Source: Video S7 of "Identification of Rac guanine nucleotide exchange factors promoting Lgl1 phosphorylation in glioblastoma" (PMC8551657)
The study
The authors use CRISPR/Cas9 to knock out PREX1, a Rac guanine nucleotide exchange factor responsive to PI 3-kinase signalling, in patient-derived glioblastoma cells, and test its role in Lgl1 phosphorylation, cell shape, motility and differentiation state.

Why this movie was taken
It is the uninduced half of a re-expression experiment. The cells are PriGO8A knockout clone 4, carrying a lentiviral doxycycline-inducible construct for PREX1 (its DHPH domain, Flag-tagged). Here no doxycycline is given; a companion movie shows the same cells with doxycycline. Single panel, phase contrast, no fluorescent marker: cells are grey with bright halos. Cells are on laminin-coated dishes at 37 °C, filmed with a 10× objective. The methods state one image every 10 min for 90 min, but this file has about 29 distinct images, so the true interval and duration are uncertain. No clock or scale bar is visible in the supplied frames.

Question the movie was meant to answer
Without induction of PREX1, what shapes and protrusions do these cells have, how do these change over time, and how much do the cells move?

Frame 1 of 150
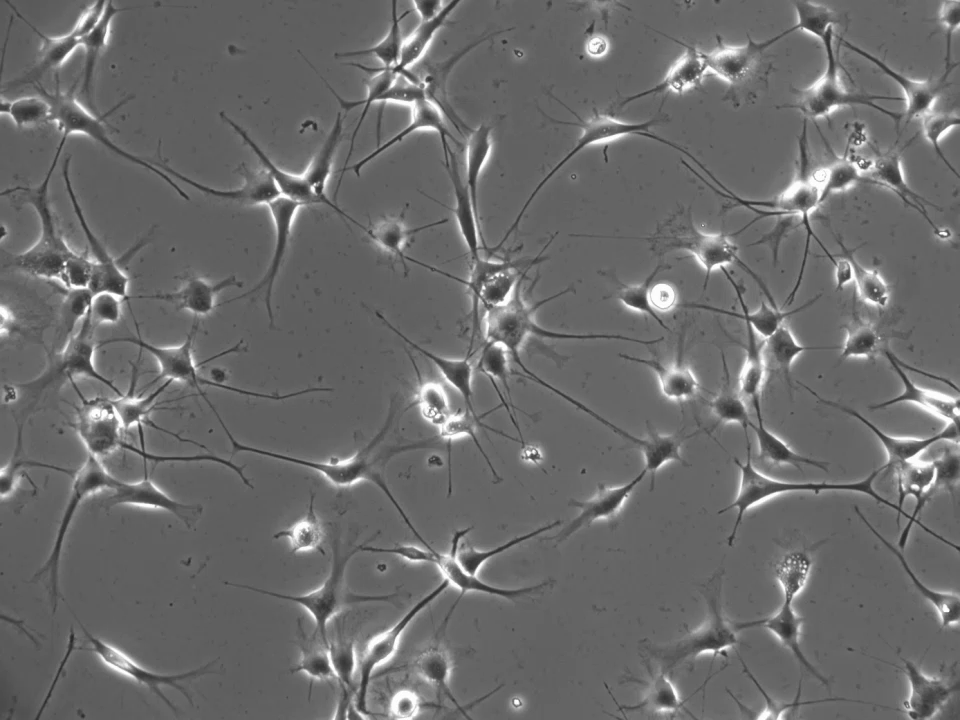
These are patient-derived glioblastoma cells attached to laminin, which their integrins bind. Such cells normally move by pushing actin-rich protrusions forward, gripping the matrix and pulling the soma along. In other systems, PI 3-kinase lipid signals and Gβγ recruit and activate PREX1, whose catalytic DHPH region loads Rac with GTP. Rac then drives branched actin assembly, which builds broad lamellipodia. Here the endogenous PREX1 gene is knocked out and the inducible DHPH construct is left off, so the cells should rely on their other Rac activators, barring leaky expression. The test is what protrusions and movement remain.

At the start, most cells are spread and strongly branched. Compact somata send out two to several thin, tapering processes, many of them several soma lengths long, giving a neuron- or glia-like form. Some processes meet neighbours, and somata gather in small clusters. Flat protrusion is not abolished: a few cells carry thin, ragged skirts with spiky edges, so some actin-driven spreading probably persists without PREX1. A few rounded, very bright cells have little attachment and could be dividing or dying; vesicle-filled somata and granular debris suggest some stress. One frame cannot show whether these long processes are growing, retracting or stable, nor how far the somata travel.

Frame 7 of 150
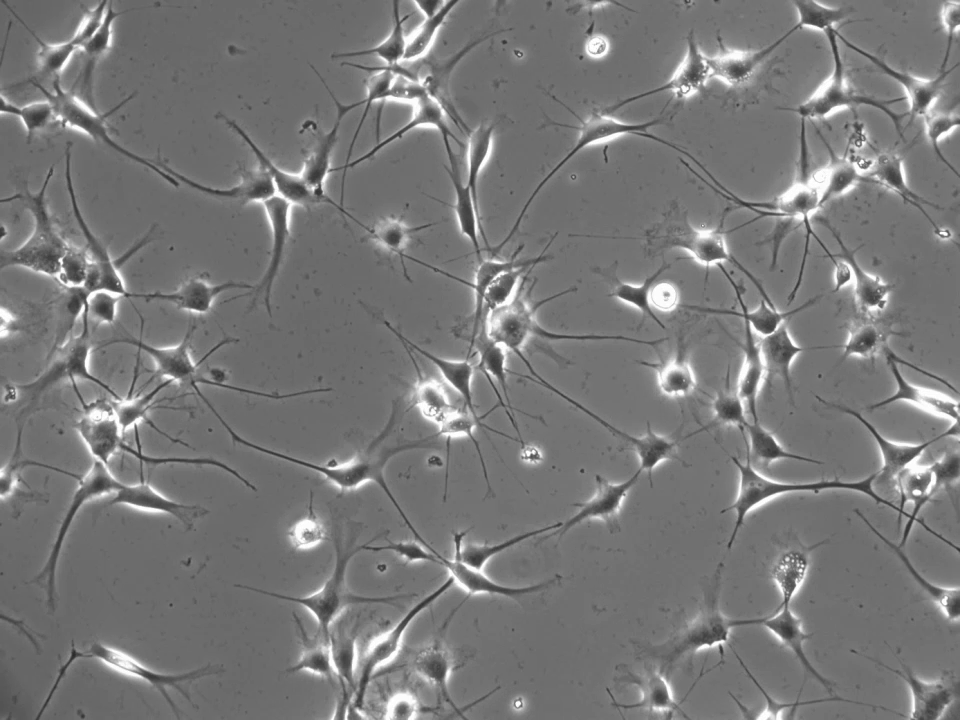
The cells are remodelling their processes much faster than they are moving their somata. Most somata have shifted by less than a cell body width, and the long processes linking neighbours keep their layout, consistent with stable adhesion to laminin and probably microtubule support.

Change is concentrated at the tips and in individual cells, in both directions. One cell in the right half has pulled in its long side process to a short stub, and its soma has rounded. Another, among the lower cells left of centre, has lost most of its spiky fringe and become bright and round, suggesting actomyosin contraction with weakened adhesion; this could precede division, death or re-spreading. Meanwhile, a cell near the upper right has extended a pointed corner that now meets its neighbour's process, and another nearby has pushed out a new tapering peak. PREX1 is therefore not strictly required for protrusion, though other Rac activators or leaky expression could supply it. The round cell beside a neighbour remains undivided, so its fate is unclear.

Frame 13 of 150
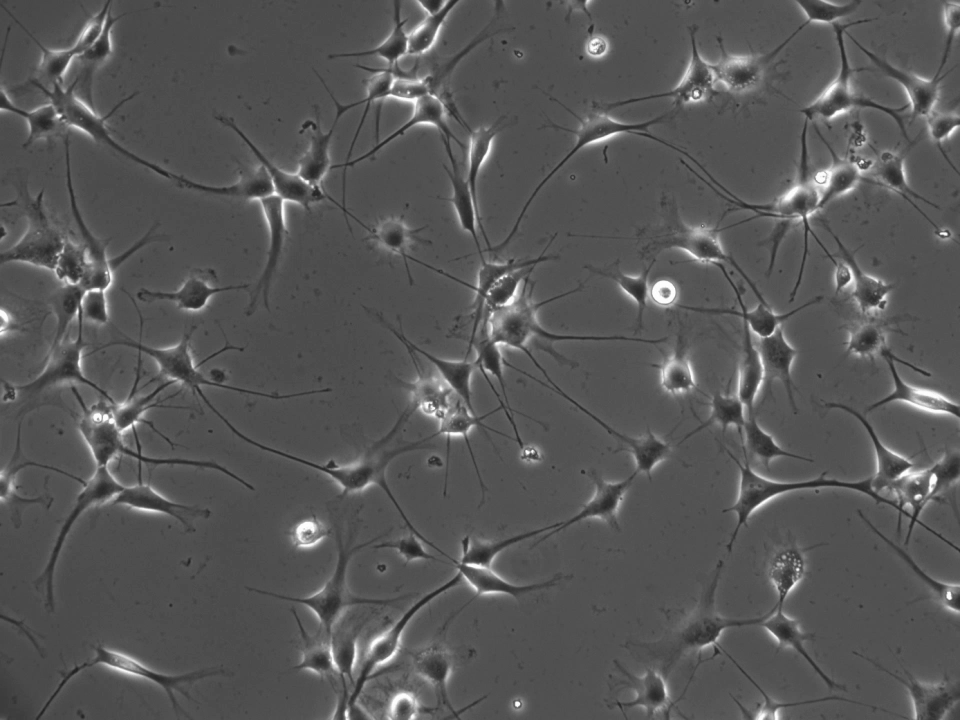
The cells keep turning over their protrusions while their somata stay nearly in place, so net migration remains low. On the left, a small cell has lost its link to the neighbouring cluster: its side process now ends in a blunt knob short of that cluster, as expected if the tip's adhesion failed and actomyosin pulled it back. A fine bridge between two cells at right also appears to be lost.

Other cells are extending. Near the round cell, one cell has pushed a pointed sheet out of its ragged skirt and its soma looks flatter, while another has sent up a longer tapering process. Local actin assembly, probably through other Rac activators or Cdc42, can thus still drive protrusion, but without a lasting single front to pull the soma along.

Halos are dimmer everywhere, so brightness alone does not show flattening. Both conspicuous round cells remain round and undivided, and most long processes persist.

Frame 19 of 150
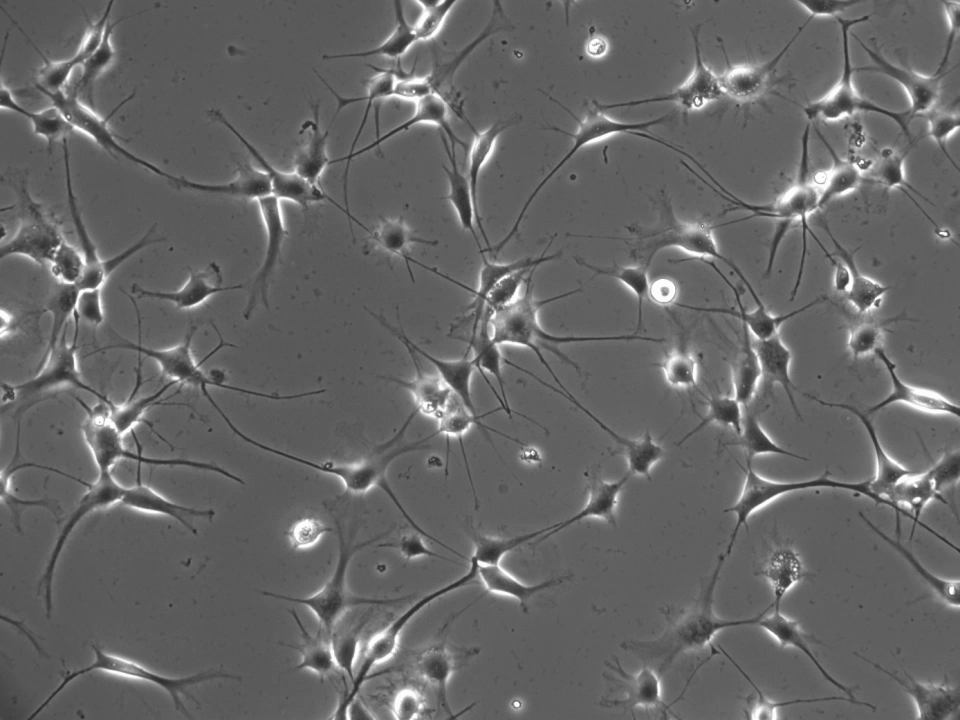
The cells are again spending their effort on lengthening and withdrawing processes while most somata stay anchored. In the lower right, a broad cell has extended its upward process until the tip reaches a branch of the cell above, and its thin, ragged sheet on the opposite flank now spreads wider. At right, a curved process has advanced its blunt tip into a longer, tapering end. Both are probably local actin assembly gripping laminin without PREX1.

Loss occurs alongside growth: a long process from the central cluster has withdrawn from the debris it nearly touched, presumably as its tip let go. Near the bottom centre, two joined cells and their shared contact with a long process have shifted together by a fraction of a soma, suggesting that tension through the linked processes moves somata, although active crawling could also contribute.

The rounded cell at lower left now shows fine spikes around its edge, possibly early re-spreading; the other stays round and undivided.

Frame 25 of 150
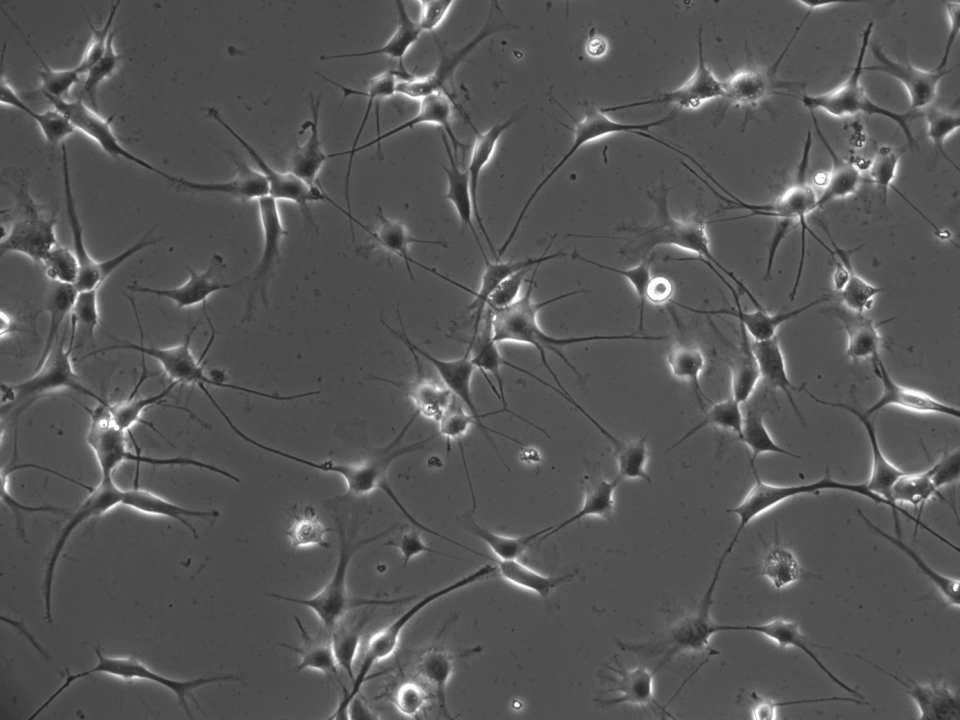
The linked cells are now moving or breaking contacts while most other somata stay anchored. The joined pair near the bottom centre has shifted again toward its neighbours on the right, and the long process touching the pair has followed, lengthening while its own soma barely moves. This fits tension carried through adhesive contacts, although crawling could add to it. The upper cell of the pair has also put out a tapering process opposite to its movement, so protrusion and displacement need not share one front.

Elsewhere, contacts fail. At lower right, the vesicle-filled cell has lost its bridge to the cell below and is now ringed by short spikes. At upper right, a long process has come away from the cell above and swung to one side, as if tension held it until its tip released.

The rounded cell at lower left has more and longer radial spikes, strengthening the case for re-spreading, probably through actin-based filopodia or exposed retraction fibres. The bright round cell near the centre right is still undivided.

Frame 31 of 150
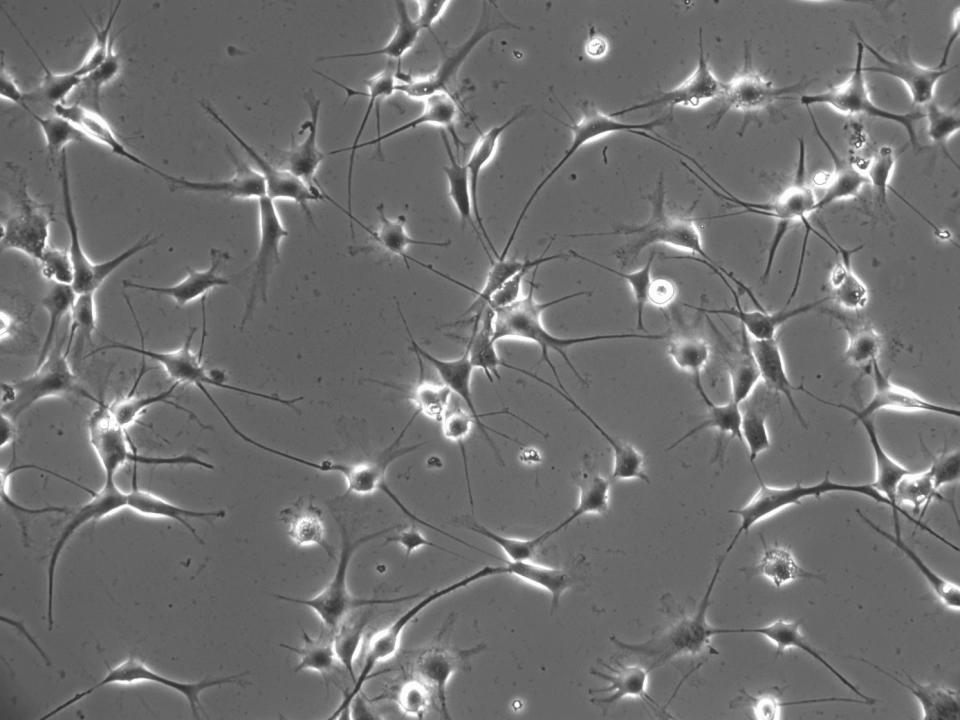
Retraction outweighs extension in several cells over this interval, while most somata still hold their positions. At right, a vesicle-filled cell has drawn in its pointed side corner and become compact. In the cluster below it, one cell has lost its tapering lower process and is now blocky. Two processes on the left have also shortened. This probably reflects lost tip adhesion and actomyosin pull; halos brightened overall, so I rely on the changed outlines.

At upper right, the long process that swung away earlier has shortened by about a third but is still in place, so a freed process here is drawn in gradually rather than in one recoil. Lower right, a fan-shaped cell's fringe now forms thicker separate fingers, perhaps because the sheet between them withdrew.

Some spreading continues. The rounded cell at lower left has a broader ragged fringe, supporting re-spreading. The joined pair moved right again, the lower cell's front now a fringed foot, so active crawling becomes more likely alongside tension. The bright round cell remains undivided.

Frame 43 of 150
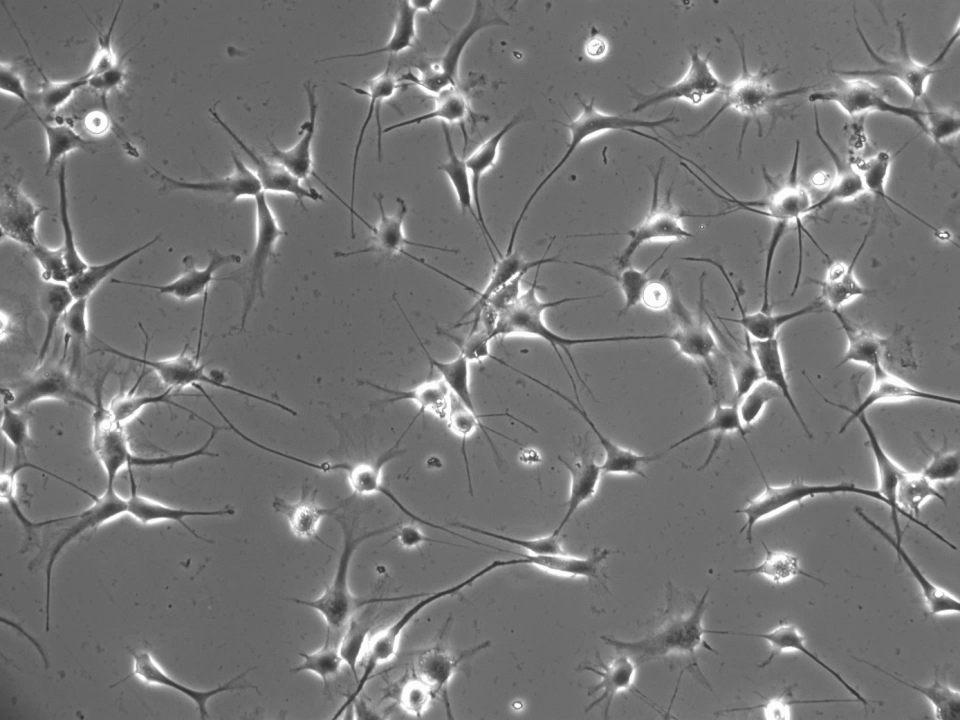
Adhesive links are failing in several places, and one cell has rounded completely. At upper left, a spindle-shaped cell pulled in its ends and became a bright sphere early in the interval, leaving a thin, beaded strand where its process had run. It has stayed round since; mitotic rounding, detachment and early death all fit.

The broad cell at lower right has lost the upward process that reached the cell above, and its remnant is now a short point. The bottom-left cell has also withdrawn a long process, and at upper right the shortening process has now been absorbed into its soma, which has flattened. Such withdrawal probably reflects actomyosin tension exceeding tip adhesion.

Protrusion continues without induced PREX1. The skirted cell near the central-right round cell has narrowed its sheet into a process meeting the cell below. The joined pair has advanced and stretched further, its lower cell still fringed in front, which favours crawling assisted by tension. In the right cluster, one cell has slid up and curled against its neighbours.

The lower-left rounded cell has gathered its fringe into separate arms and its halo has thinned, so its re-spreading is slow but continuing.

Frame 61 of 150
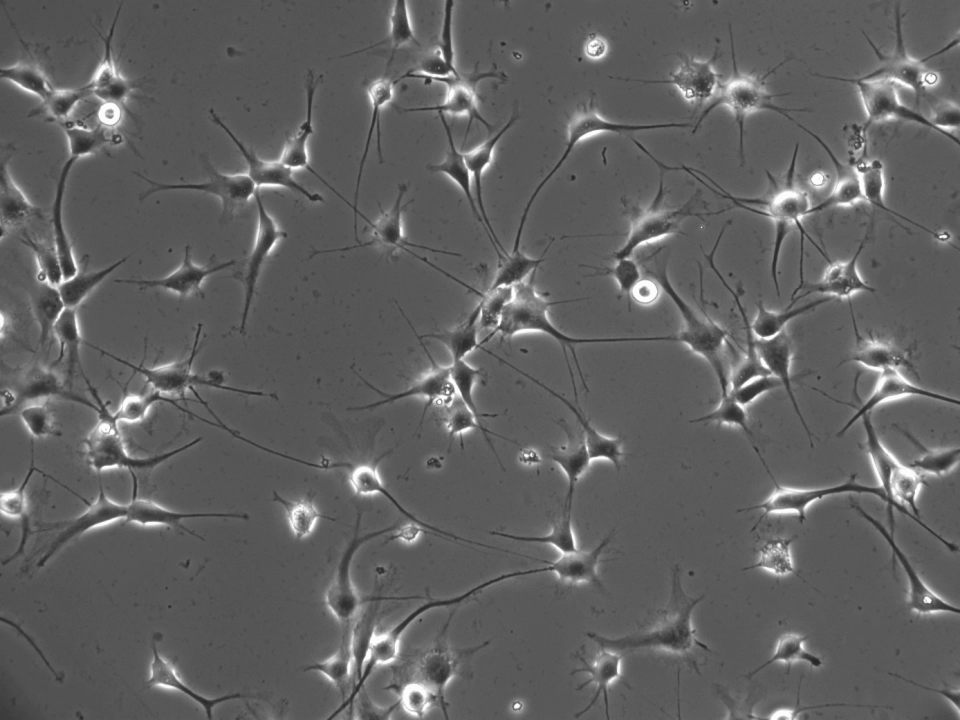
The cells are still trading old processes for new ones without organising sustained migration. The lower cell of the advancing pair has largely stalled: its stretched, fringed body has gathered into a compact soma, still tethered by its long process. Its partner has separated a little and aligned with the process of a cell above, as if contact and tension now steer it, so the earlier crawling was not persistent.

Two cells have lost anchorage. At lower right, a small cell abruptly pulled in its long process to a stub late in the interval, probably by actomyosin recoil after the tip released. At upper right, an angular cell has contracted into a vesicle-filled body ringed by spikes.

Others show that this compact state can be reversible. A vesicle-filled cell at right has broadened and regained tapering arms, and the skirted cell beside the central-right round cell now has a spindle-like body with a long, distinct process. Actin assembly and adhesion are evidently still working without induced PREX1. Neither conspicuous round cell has divided.

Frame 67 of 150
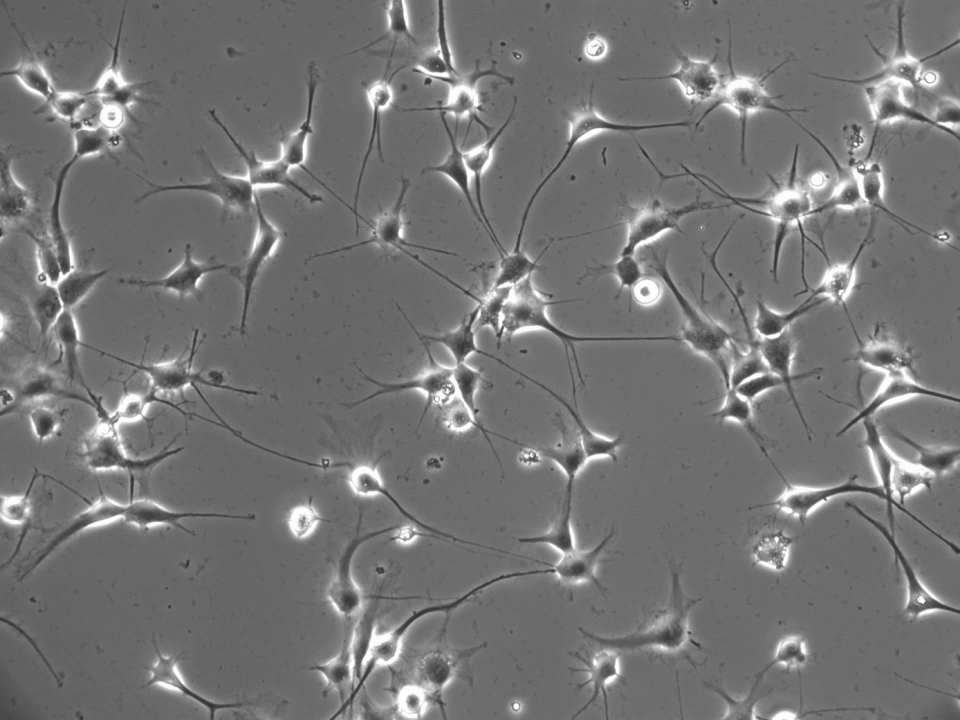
Contraction is the more common change this interval, while most somata stay within a fraction of a cell width of where they were. The right-hand cell that had regained its arms has drawn in its side corner and become compact and bright again, keeping a process toward the cell above. This suggests repeated switching between spread and contracted states rather than steady polarisation. A spiky cell at the base of the central cluster has rounded up, a small cell at far left has lost its downward process, and the small lower-right cell has lost its blunt side foot. Weakened adhesion under actomyosin tension probably underlies these changes.

The lower-left rounded cell has lost its forked arm and nearly all its spikes and become bright again, so its partial re-spreading has reversed.

Protrusion persists: a compact cell at lower right has flattened into an angular, spiky shape, the skirted cell near the central-right round cell now has a distinct tapering side process, and the bottom-left cell has put short spikes out around its soma while its forked process holds. The central-right round cell remains undivided.

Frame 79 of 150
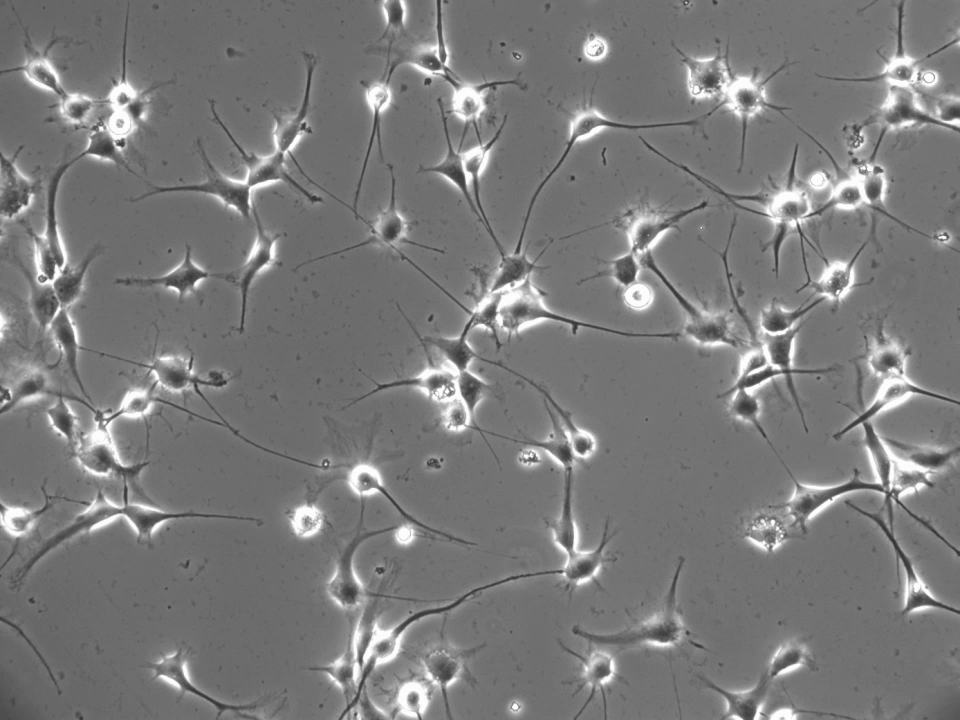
Contraction and loss of contacts again dominate, as cells drop side branches while their main processes hold. The long right-hand process from the central cluster loses its downward branches, leaving a nub on a shaft that still reaches its neighbour. Near the bottom centre, a thin process that had reached toward the joined pair now ends well short of it. Above that pair, a cell withdraws its pointed side arm and rounds late in the interval. In the upper-left cluster, two somata also become compact and draw apart, though thin links still join them. Tip or branch release under actomyosin tension probably explains this.

Contraction is not one-way. A small compact cell at far left stretches into a spindle and shifts slightly, while a compact cell at bottom right elongates along its neighbour. At lower right, a cell sends short spikes toward the vesicle-filled cell, narrowing the gap. These responses suggest continuing local actin assembly without induced PREX1, but most somata remain near their earlier positions. The central-right round cell shifts slightly and has still not divided.

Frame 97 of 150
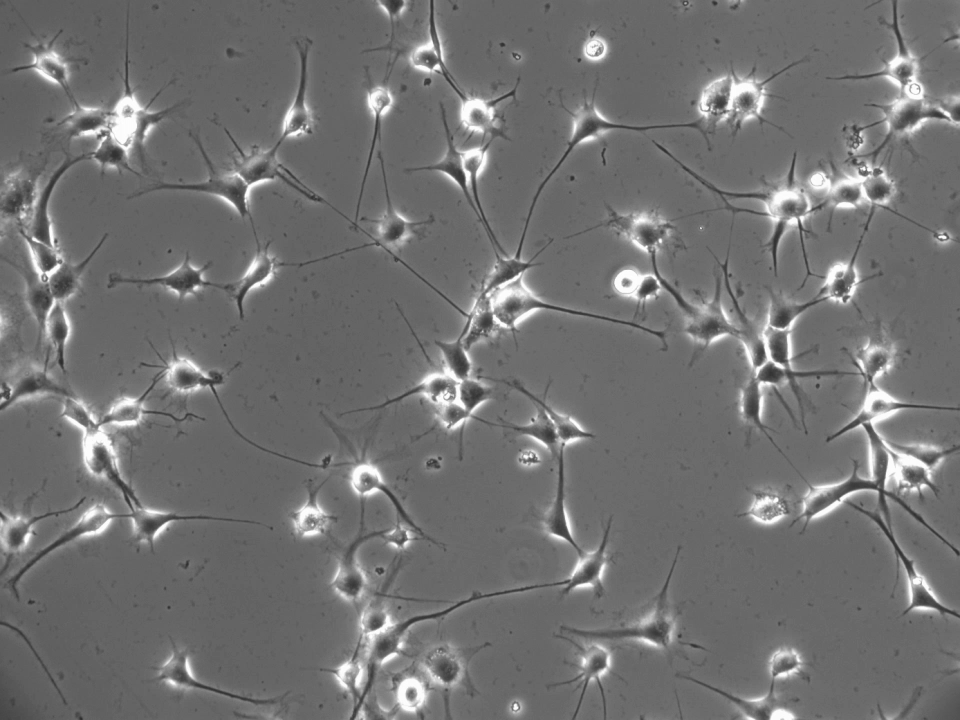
Several cells are regaining adhesion, so rounding is reversible in some of them. The small bright round cell beside a long process at lower centre stays spherical at first, then quickly becomes angular and spiked, consistent with integrin attachment to laminin and local actin assembly. In the joined group to its right, the soma that had just rounded sends its pointed arm out again. The lower-left rounded cell has put out a distinct upward process and a ragged fringe, a second attempt at spreading.

Contraction continues elsewhere. At upper right, two neighbours draw together; one becomes compact while the other loses its long downward processes. The central cluster's long process retreats from its neighbour, and the formerly skirted cell loses its side process. In the right cluster, however, a process lengthens until it meets the next cell.

The dark neighbour of the central-right round cell crawls past it, about one soma width, from one flank to the other, while the round cell drifts the opposite way and stays undivided. Their opposed movement shows they are not travelling as a unit. In the upper-left cluster, the sphere that has been round for many images lengthens late in the interval, as expected if it is in mitosis, though pressure from its neighbours could also deform it.

